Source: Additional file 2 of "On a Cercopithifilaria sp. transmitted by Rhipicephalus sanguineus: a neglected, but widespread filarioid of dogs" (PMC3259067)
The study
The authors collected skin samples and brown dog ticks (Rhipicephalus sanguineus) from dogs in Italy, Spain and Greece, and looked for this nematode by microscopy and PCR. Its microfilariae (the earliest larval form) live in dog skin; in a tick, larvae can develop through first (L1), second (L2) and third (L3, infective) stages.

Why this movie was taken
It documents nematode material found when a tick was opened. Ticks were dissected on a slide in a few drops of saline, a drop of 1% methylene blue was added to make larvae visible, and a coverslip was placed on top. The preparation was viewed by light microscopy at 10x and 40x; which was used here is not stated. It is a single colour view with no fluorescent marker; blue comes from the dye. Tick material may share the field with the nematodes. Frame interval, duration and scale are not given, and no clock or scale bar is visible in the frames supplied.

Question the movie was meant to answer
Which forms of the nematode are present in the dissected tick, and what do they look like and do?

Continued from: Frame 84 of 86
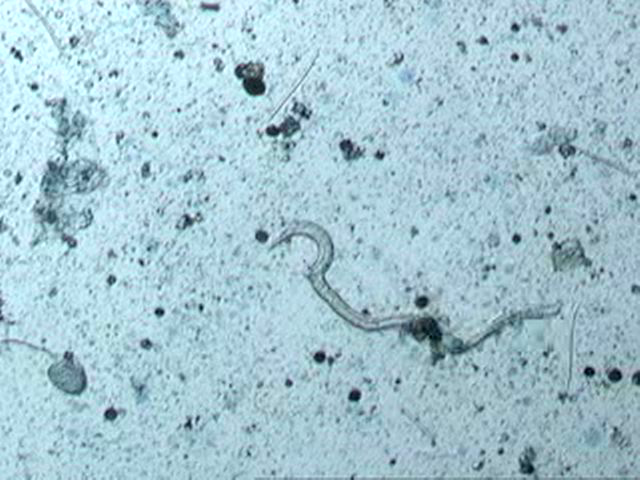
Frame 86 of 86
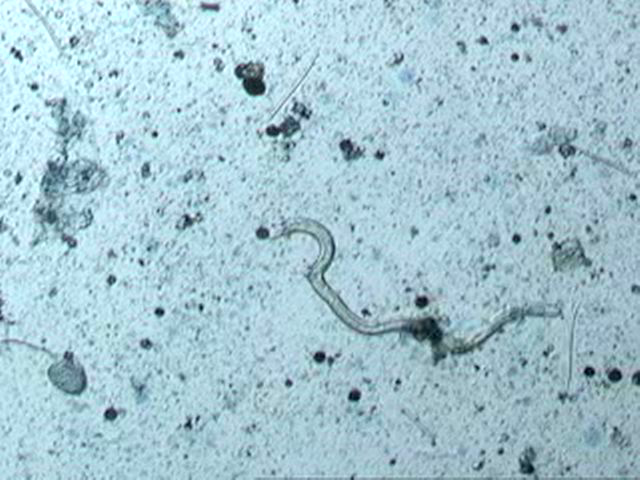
The larva is still slowly opening the hook at its free end, probably because muscle on the hook's inner face keeps relaxing or the opposite face is shortening. The fine tip swings up to the small dark body, which shifts slightly the same way, so the worm is again pushing it. The middle moves only a little under the fixed clump, so bending is again stronger in some regions than others, rather than one even wave.

Beyond the clump the far limb rises more steeply and bends more sharply at the collar, while its tip stays almost in place. The ragged material shows less along that limb's lower side, consistent with slight rotation, but shed cuticle and tick tissue both remain possible.

The movie ends with one actively bending, probably living larva, about 30 times as long as wide and a little over four times the length of the slender filaments, which never moved. If those are microfilariae, this matches the reported C. bainae L2 (about 798 by 26 µm, beside microfilariae under 200 µm) better than L3 (about 1,700 by 27 µm, over 60 times as long as wide; PMC10601261, PMC7183667). Without scale or clear internal anatomy, L2 is a leaning and not an identification.

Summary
A nematode larva moves by shortening longitudinal muscle on one side of its body against internal pressure held in by the cuticle. In the opened tick's debris, one thick worm does this throughout, while surrounding debris moves mainly where the worm touches it. Times are frame numbers, because no interval is given, and jumps of the whole worm at frames 73 and 84 suggest missing frames. The larva deepens its arch (frames 1–5), pushes a dark sphere (frames 6–8), and curls into a nearly closed loop (frames 13–16) as its arch bend moves outward along the body. It then forms an S-shape and zigzag (frames 20–25) and closes a loop, with its limbs touching or overlapping but not crossing (frames 36–43). Later it spreads out (frames 54–86) while the free tip pushes a small dark body (from about frame 58). In this phase its bends drift across the slide, yet each keeps nearly the same place along the body, close to 16, 42, 62 and 74% of the way from the free tip, and mainly deepens or relaxes. Muscle control therefore looks regional. Bends that do not travel give little thrust, which with loose debris to push against probably explains the lack of progress. The slender filaments never move.

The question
The movie answers this partly. It clearly shows one long, smooth-walled, unbranched worm bending actively, so probably a living larva (clearest in frames 3, 13–16, 43 and 65–86). It coils, straightens, reverses bends and pushes debris. Its free end tapers to a fine point and its far end is blunt, so the free end is probably the tail. It is about 30 times as long as wide. Reported C. bainae L1 resemble microfilariae (about 190 by 5.5 µm), L2 average about 798 by 26 µm, and L3 about 1,700 by 27 µm (PMC10601261). The worm's proportions therefore argue against a C. bainae L3. Microfilariae and L1 are similarly proportioned to L2, so the choice of L2 rests on its being a little over four times as long as the filaments, if those are microfilariae, and on ragged material near both ends. L2 is the best fit, but without scale or internal anatomy neither stage nor species is confirmed. Two straight filaments (frames 1–86) could be motionless microfilariae or tick fibres. No moult or change of stage is seen.

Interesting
1. The two straight filaments are nearly equal in length, and the worm is about 4.3 times longer, close to the ratio of reported C. bainae L2 to microfilariae. Two stages may share this tick. Confidence is low to moderate, because other fine threads in the field look like tick fibres. Calibrated measurement, nuclear staining and PCR on picked filaments would test this.

2. Ragged material stays at two fixed places: a collar about a tenth of the body length from the blunt end (clear from frame 22, probably earlier) and projections about a quarter of the length from the fine tip, where the early knot and V lie. C. bainae L2 are described with first-moult cuticle at both ends (PMC10601261), so this may be loose cuticle, though snagged tick tissue is possible. Confidence is moderate for attachment and low to moderate for cuticle. High-magnification interference contrast or electron microscopy could look for a second cuticle.

3. The late bends stand still along the body, and the sharp V always recurs at the place of the early knot before rounding out (frames 1–43). This could mean regional muscle control, a locally weak or constricted body wall, or stress from dissection, saline or dye. Confidence is moderate for the standing bends and low for their cause. Midline curvature could be tracked with known timing in several larvae, with and without dye, and in a stiffer gel.

